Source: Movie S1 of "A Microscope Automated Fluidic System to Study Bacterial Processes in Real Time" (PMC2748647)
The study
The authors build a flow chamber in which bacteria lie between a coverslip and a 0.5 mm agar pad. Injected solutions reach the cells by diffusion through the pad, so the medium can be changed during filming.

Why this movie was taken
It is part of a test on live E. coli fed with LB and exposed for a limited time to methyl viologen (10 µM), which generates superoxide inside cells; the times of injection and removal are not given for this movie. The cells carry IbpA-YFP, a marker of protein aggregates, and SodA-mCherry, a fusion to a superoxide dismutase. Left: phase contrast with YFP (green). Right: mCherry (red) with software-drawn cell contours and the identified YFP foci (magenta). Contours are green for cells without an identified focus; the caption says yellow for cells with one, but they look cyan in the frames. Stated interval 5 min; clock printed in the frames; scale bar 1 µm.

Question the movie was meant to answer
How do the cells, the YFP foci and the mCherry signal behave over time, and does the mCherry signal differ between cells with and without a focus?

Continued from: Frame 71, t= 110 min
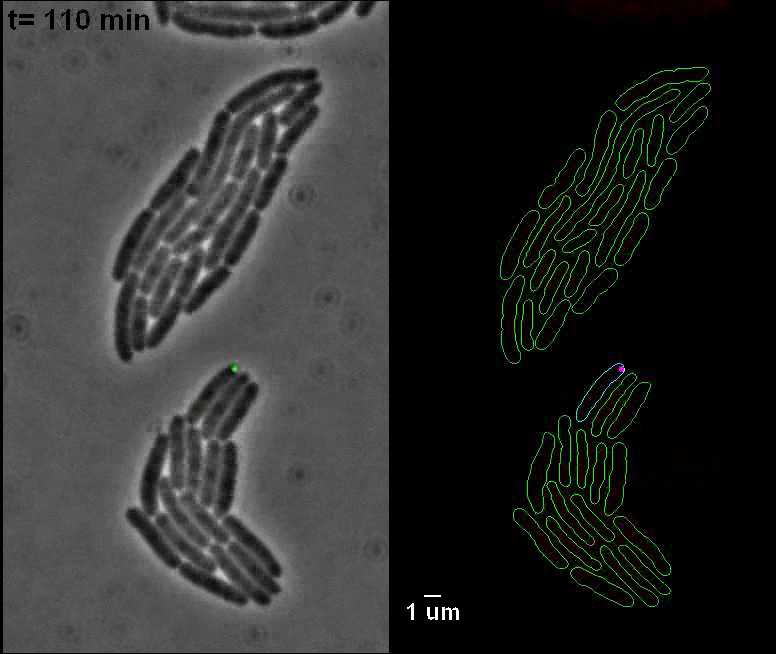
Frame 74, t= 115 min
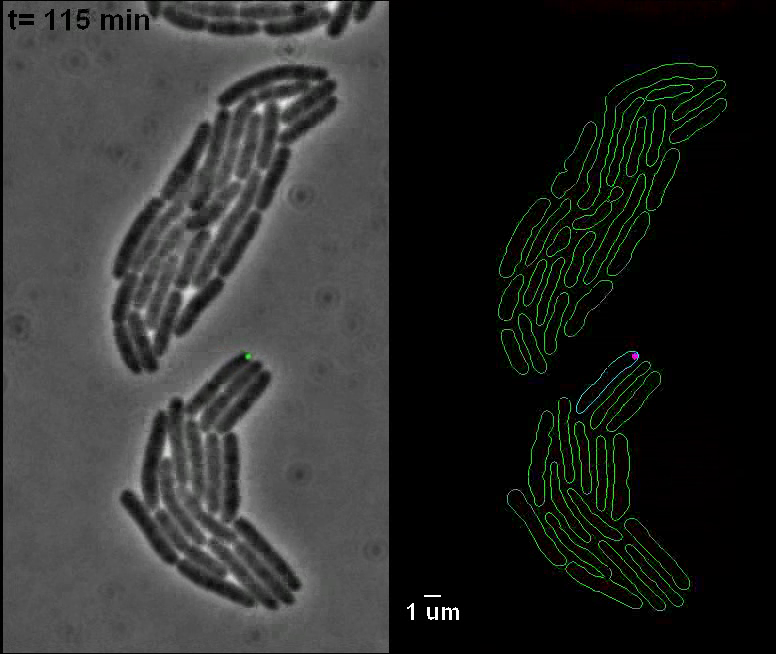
The cells remain out of phase: the aggregate family elongates toward its next round while the other keeps dividing. The aggregate family still counts sixteen. Its carrier grows from about 4.2 to 4.8 µm, still compatible with doubling in roughly 25 min, and its focus-free relatives lengthen alongside. The IbpA-YFP focus stays at the old pole. Its family's interior rods bow again, so the stress relieved by the last round is probably rebuilding.

In the other family, the flank rod at the end nearest the carrier splits into daughters of about 3 µm. The inner long rod now shows a probable break at the bend, suggesting it too was late rather than blocked; one outline there joins two rods that phase contrast separates, so I would not trust an exact count. The rows have slid and bent sharply, and darker rod ends in the interior are probably overlapping their neighbours under pressure.

SodA-mCherry stays near background, in carrier and focus-free cells alike.

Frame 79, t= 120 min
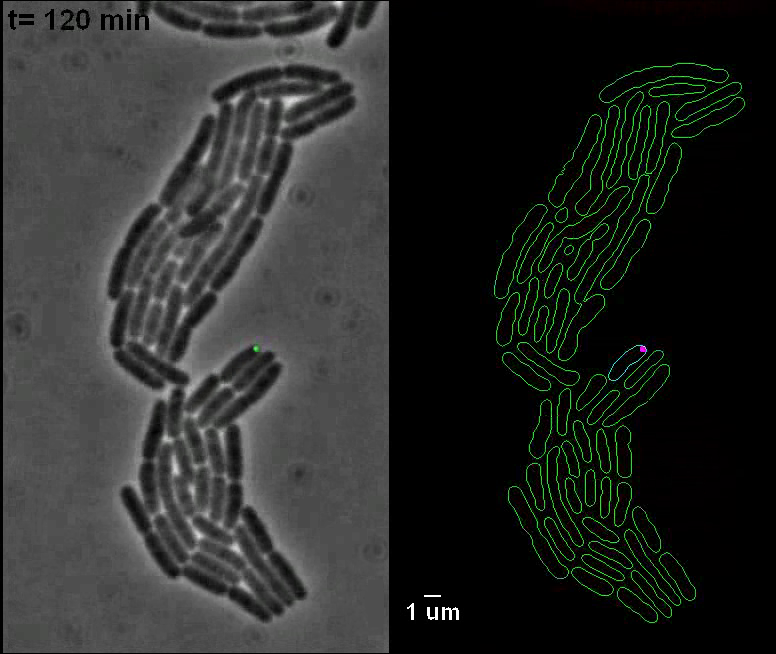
The aggregate family has entered its fifth round of division nearly in step, rising from sixteen to roughly twenty-eight outlines in 5 min. A few long rods remain undivided, including a focus-free neighbour of the carrier, and at least one outline spans a pinched pair. The carrier divides with the majority, its fifth division and again about 20 min after the last, into daughters of about 2.6 µm each. It is born shorter than at 60, 80 or 100 min, so its frequent divisions reflect a shorter length at division, not faster growth. The single IbpA-YFP focus stays at the old pole of the outer daughter, so through five divisions the aggregate has neither been shared nor visibly slowed its carrier.

In the other family, the rods nearest the carrier swing sharply across the ends of their rows, probably pushed by elongating neighbours, until one tip almost touches the aggregate family. The two families may soon press on each other. A dark interior rod appears to lie across others, strengthening the case for overlap; outlines there are unreliable.

SodA-mCherry stays near background, with no visible carrier difference.

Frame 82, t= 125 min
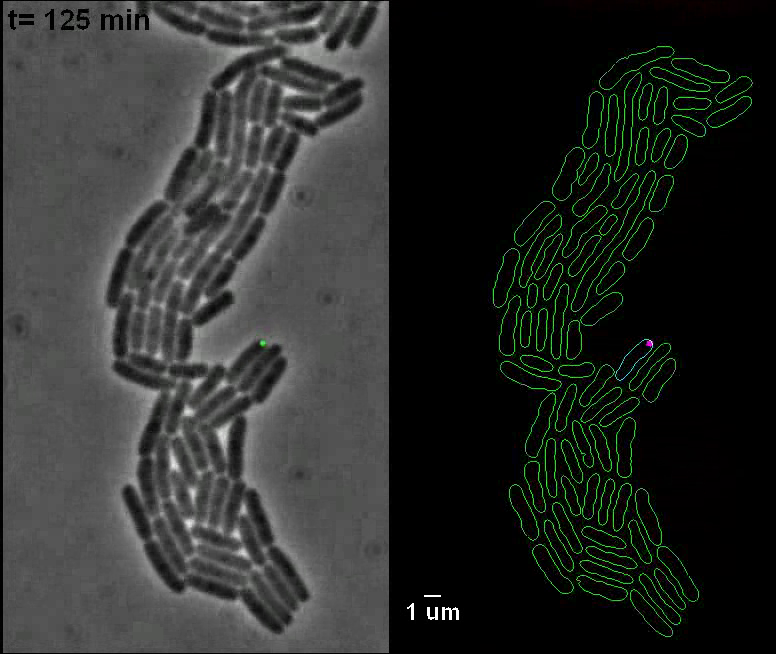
The family without an aggregate takes its turn to divide, going from about thirty outlined cells to the low or mid-forties in 5 min, although part of that rise is the software resolving pairs already separate at 120 min. Many flank rods split, and one daughter swings out sideways, probably turned by its neighbours' elongation.

The aggregate family reaches thirty-two, the number expected after five rounds in 125 min, so every line in it, carrier included, has divided five times. The carrier's long focus-free neighbour has split, so it too was late, not blocked. The carrier grows from about 2.6 to 3.0 µm, keeping its single IbpA-YFP focus at the old pole.

The two families now meet: the rod that had swung toward the aggregate family has divided, and one daughter lies against it. The other family's opposite end reaches the separate colony beyond it. In the crowded interior, two short dark rods lie across others, favouring overlap, probably because agar no longer holds every cell in one layer.

SodA-mCherry stays near background, with no visible carrier difference.

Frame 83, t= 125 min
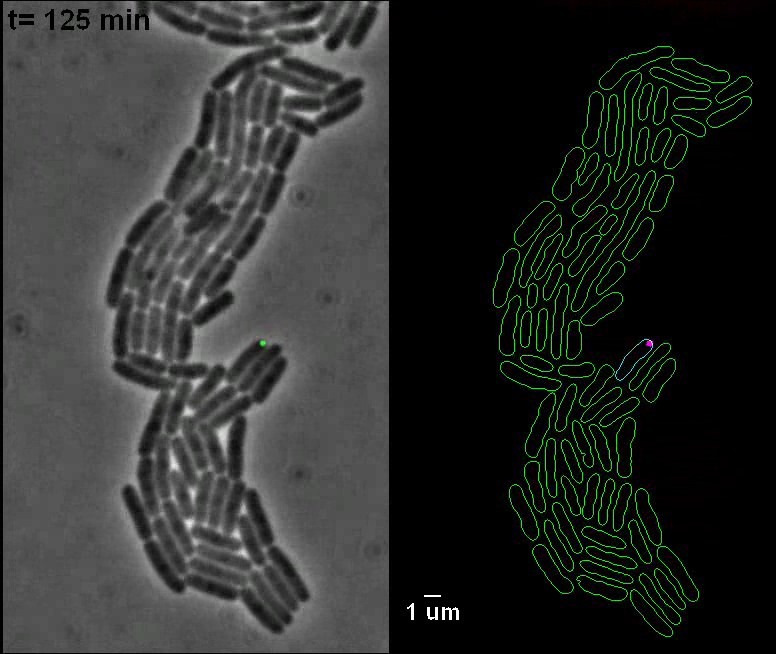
The bacteria have not moved on: the clock still reads 125 min and every rod, outline and focus is where it was, so this is a repeated image of the same moment and says nothing about arrested growth or a steady state.

The state it holds answers the question only in part. One founder's aggregate has passed through five divisions to a single old-pole cell, without visible delay to its carrier, while the focus-free relatives kept growing. SodA-mCherry rose and fell in carrier and focus-free cells alike, and the early differences were larger between families, and between two focus-free sisters, than between the carrier and its own sister. That argues against a large effect of this aggregate on the presumed superoxide response, but with one carrier at any time, light from packed neighbours, and a late signal too near background to compare, a modest effect would go unseen.

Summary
These E. coli grow, divide and adjust their superoxide defence while one protein aggregate is passed down a single line. On LB, the focus-bearing founder gave 32 cells in 125 min, a generation of 25 min; the focus-free family reached the low or mid-forties.

SodA-mCherry was barely visible at 0 min, rose from 15 min, was clear by 20 min, level from 45 to 55 min, falling from 60 min and near background by 105–110 min. This fits methyl viologen inducing sodA, probably through SoxR–SoxS, followed by shut-off and dilution, though injection times are unknown. Slow mCherry maturation (PMC3796512) means that sodA itself was probably switched on and off earlier than the signal shows.

The IbpA-YFP focus stayed at one pole, the carrier's old pole after the first division, while septa formed elsewhere. It was dim and shifting until 10 min, then bright. It went to one daughter at each of five divisions, seen by 30, 60, 80, 100 and 120 min. No second focus was detected.

Elongating rods slid, bowed and folded at new septa. By 125 min the families touched, and some interior rods probably overlapped.

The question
Partly. The frames clearly show growth and focus inheritance: the carrier's family kept doubling, and one focus remained near one pole from 0 to 125 min. SodA-mCherry rose and fell in all cells.

I found no consistent difference between cells with and without a focus. At 0–10 min the focus-bearing cell read about twice the other, near background; by 20 min it was no longer the brightest. At 30–55 min the carrier matched its focus-free sister to within about 10%, while two focus-free sisters differed by 25–30% at 20–30 min. From 75 min the carrier read slightly low, but no lower than expected for a cell exposed at the edge. A large effect of this aggregate is therefore unlikely. With one carrier at a time, near-saturated display at 45–55 min and almost no signal by 110 min, a modest effect cannot be excluded.

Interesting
1. The focus-free cell that divided about 20 min late was brighter in SodA-mCherry than its sister from 20 to 40 min, and its daughters still exceeded their outer cousins at 70–75 min. Cells may inherit different regulator or SodA levels, or shorter newborns may accumulate more. Confidence is moderate that the difference is real, low for its cause: it is one pair, and neighbours' light and display saturation interfere. Follow many founders, alternating pulses and washout, with background-corrected intensities and isolated cells.

2. SodA-mCherry fell by about 55% from 55 to 70 min, against roughly one-third expected from dilution. The total in each family about halved from 55 to 75 min, then fell only about 20–30% over the next 20 min. Bleaching or degradation at a fixed rate should have continued, so a loss limited in time, or a change in exposure or display scaling, is more likely. I am confident of the displayed fall, not its cause. Record raw intensities, vary light exposure, block synthesis, compare protease mutants and measure the fusion by immunoblot.

3. The aggregate carrier was never visibly delayed. It divided every 20 min from 60 min on, without elongating faster: its length before division fell from about 5.8 to 4.8 µm and its birth length from about 3.6 to 2.6 µm. In other work, growth falls with the share of the cell an aggregate occupies, not with its mere presence (PMC12802146); this one may be too small to matter. Confidence is moderate for no large cost, low for any link between the aggregate and early division. Compare many carriers with their sisters over longer films, across focus sizes and pole ages.

